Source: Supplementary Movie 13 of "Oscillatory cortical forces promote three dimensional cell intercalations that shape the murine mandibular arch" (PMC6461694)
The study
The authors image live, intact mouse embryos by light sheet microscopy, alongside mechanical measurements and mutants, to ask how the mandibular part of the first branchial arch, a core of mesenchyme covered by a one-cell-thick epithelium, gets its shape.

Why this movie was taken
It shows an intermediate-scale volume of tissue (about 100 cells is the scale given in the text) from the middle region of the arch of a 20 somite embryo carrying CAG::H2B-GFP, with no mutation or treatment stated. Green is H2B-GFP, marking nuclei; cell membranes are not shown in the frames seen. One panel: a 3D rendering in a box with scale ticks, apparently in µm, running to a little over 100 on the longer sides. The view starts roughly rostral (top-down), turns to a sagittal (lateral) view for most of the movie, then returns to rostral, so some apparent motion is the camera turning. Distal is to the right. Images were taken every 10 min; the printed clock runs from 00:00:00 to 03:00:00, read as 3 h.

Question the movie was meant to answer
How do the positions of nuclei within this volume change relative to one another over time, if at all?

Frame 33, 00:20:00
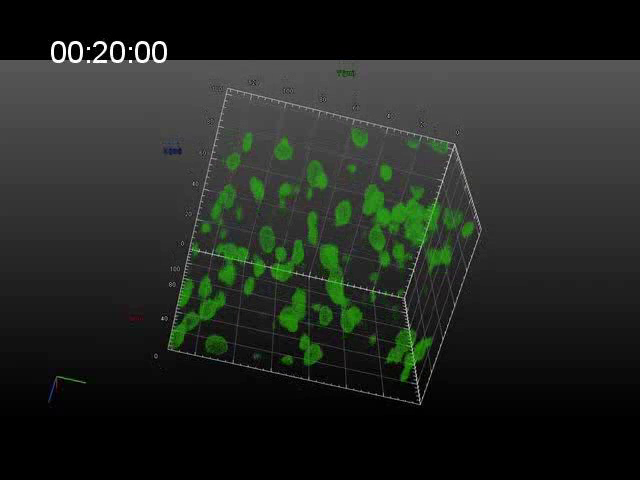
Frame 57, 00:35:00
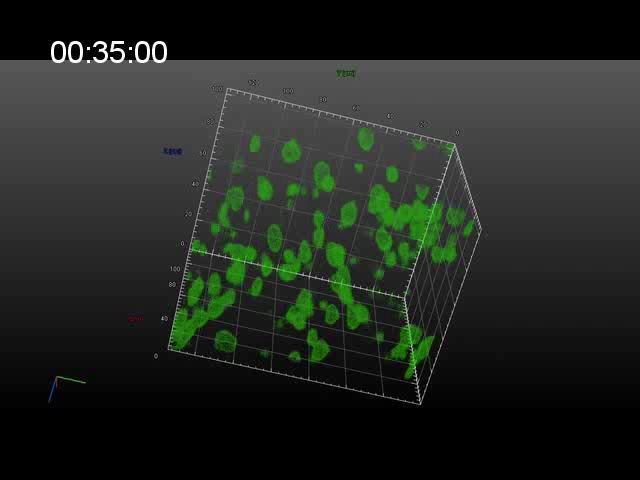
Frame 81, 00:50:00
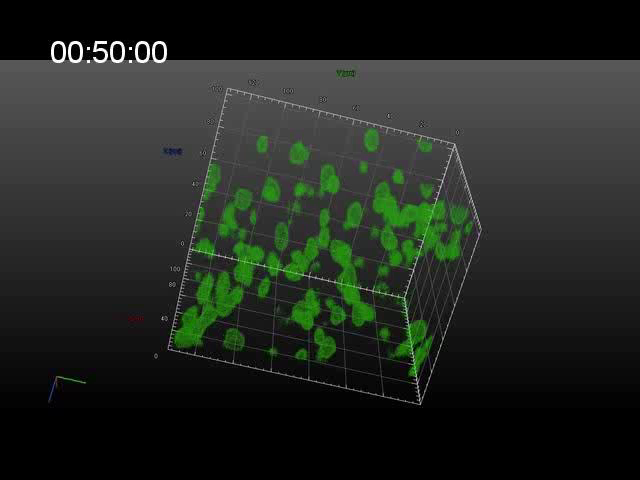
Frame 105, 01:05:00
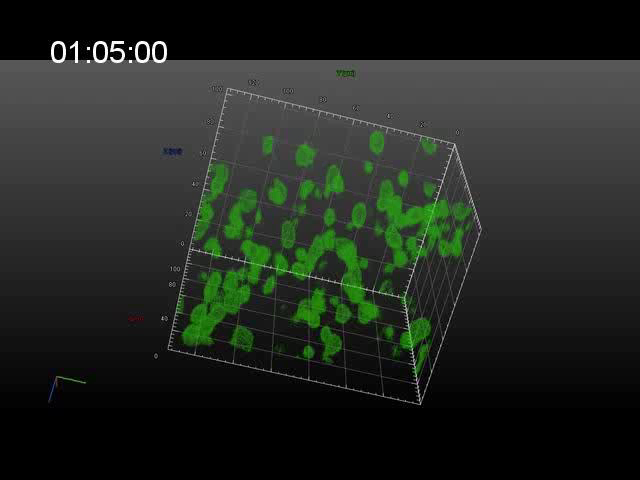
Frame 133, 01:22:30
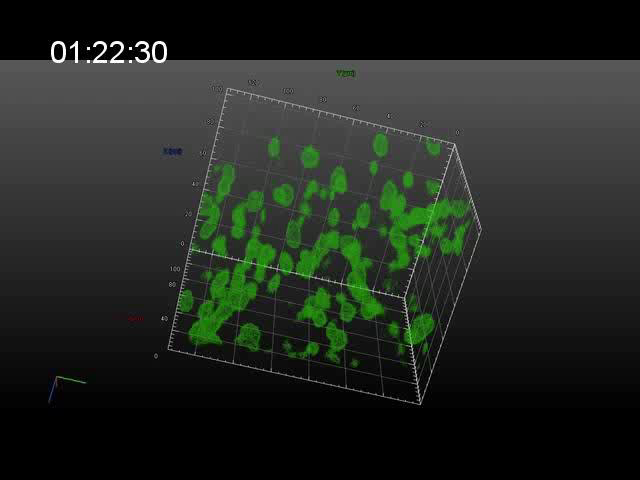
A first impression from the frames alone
Nuclear spacing shrinks along as well as across the arch, unlike simple in-plane convergent extension. Seen: proximal nuclei gain on distal ones and lower nuclei rise towards upper ones. The notes estimate projected shrinkage of about 13% across and 10% along the arch. Established: convergent extension narrows one axis while lengthening another. Inference: the extension may lie along the unseen depth axis, or the tissue may be compacting, losing extracellular volume, or turning out of the view plane. Lengthening in depth would mean that convergence is three-dimensional.

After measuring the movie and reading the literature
Jaw-arch nuclei close in along the arch too
In one small block of tissue from the middle of a living mouse jaw arch, 24 nuclei that could be placed in 3D moved about 8% closer together along the arch, as well as closer across it, but whether this is tissue shaping or the mounted sample shrinking could not be tested in this movie.

The test that would decide the cause, spacing of beads beside this block, cannot be run: Movie 13 shows none. What follows is one block from one embryo.

The reader saw nuclei drawing together along the arch as well as across it. That is in the pixels. For 37 nuclei followed through the steady view, spacing falls to 0.883 along and 0.857 across, smoothly.

The view is a perspective rendering, so I recovered the camera from the box edges. The tissue recedes about 25 um, which alone shrinks the picture to 0.958 on both axes: about a third of the effect. The fitted rotation adds almost nothing.

The camera turns at both ends let nuclei be placed in 3D: 29, of which 24 were kept. Along the arch the stretch is 0.916 (0.897-0.940), 0.923 by a rank method on all 29, and 0.918 in a reverse fit, all outside the rigid-motion null of 0.972-1.028. This claim is firm. Z (0.860; reverse 0.912) is borderline and X (0.905; reverse 0.993) cannot be told from no change. Local volume change is 0.71 in one direction of fit and 0.83 in the other; the second lies inside the null. So volume loss is likely, not proved, and slight lengthening along X, close to the viewing direction, is not excluded.

Other movies are mixed. In Movie 12, 340 tissue points contract to 0.946 along and 0.929 across, but three specks at two sites outside or at the edge of the tissue also close by 3-4%. They may be beads, or debris stuck to tissue; they close less than tissue does. Drift-corrected tracks in Movie 7 give only 1-2%. In Movie 11 the proximal part shortens on both axes (0.979, 0.957), but the whole grid barely shortens along the arch (0.996) and the distal column lengthens to 1.056. These numbers favour a contracting or settling mount supplying much of the 8%, with some local tissue shortening possible. The drift correlation in Movie 13 (r=-0.99) is weak evidence, since smooth trends correlate.

The paper partly has this. Fig. 2i plots slightly negative proximodistal strain proximally and positive strain only distally, though the text speaks of elongation. Fig. 3c shows two clusters from this volume tightening. Supplementary figure pages were read as text only. No 3D strain for this block was found there or in searches. PMC13223115 concerns fixed tissue.

Rates are uncertain: images change every 5 min of printed clock, against 10 min in the legend.

Verdict: observation confirmed; shortening along the arch survives in 3D, so simple in-plane convergent extension does not describe this block's motion; compaction, mount contraction and a small hidden extension remain unseparated.

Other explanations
1) True tissue compaction (about 27%). For: determinant 0.62-0.83 across fits; Movie 11 proximal part loses area (0.937). Against: reverse-fit determinant 0.828 lies inside the null; 17-29% loss is large beside the paper's 1.7% per h density change (sign not checked); Movie 12 specks converge too. 2) Perspective alone: rejected as whole cause; explains about 4 of 12-14 points. 3) Rotation out of view: translation plus fitted rotation predicts only 0.958/0.960; about 3% as main cause. 4) Lengthening hidden in depth: the view is mostly along X, the least certain axis (0.79-1.01; reverse 0.99); no lengthening found, a slight one not excluded; about 10%. 5) Tracking or depth bias (about 10%): could inflate X and Z, but edge filters and both regression directions keep Y at 0.90-0.93.

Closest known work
PMC6461694 (source, opened): nearest; Fig. 2i already plots small negative PD strain proximally, in plane, in another movie. Left as new: a 3D estimate for the Movie 13 block with shortening along the arch of about 8%, larger than the plotted few percent, cause open. PMC13223115 (opened, passages only): fixed mouse mandibular prominences, cell divisions and shape; cites Tao et al. for intercalation; no live strain in the passages read. PMC8126411 (not opened): live cell movements in chick frontonasal mass.

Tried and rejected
Start-to-end tracking left 1 track of 524 seeds; replaced by per-phase tracking with a reprojection test. Bead search in Movie 12: first attempt returned nothing, second also picked up grid-line artefacts; only 3 bright specks followed in a check used. Nuclear size as a shrinkage control: unusable. Movie 17: too few nuclei. Missing tests: bead spacing in Movie 13, raw stacks, nuclear volume, other embryos. Searches found no 3D strain report, but match only titles and abstracts.

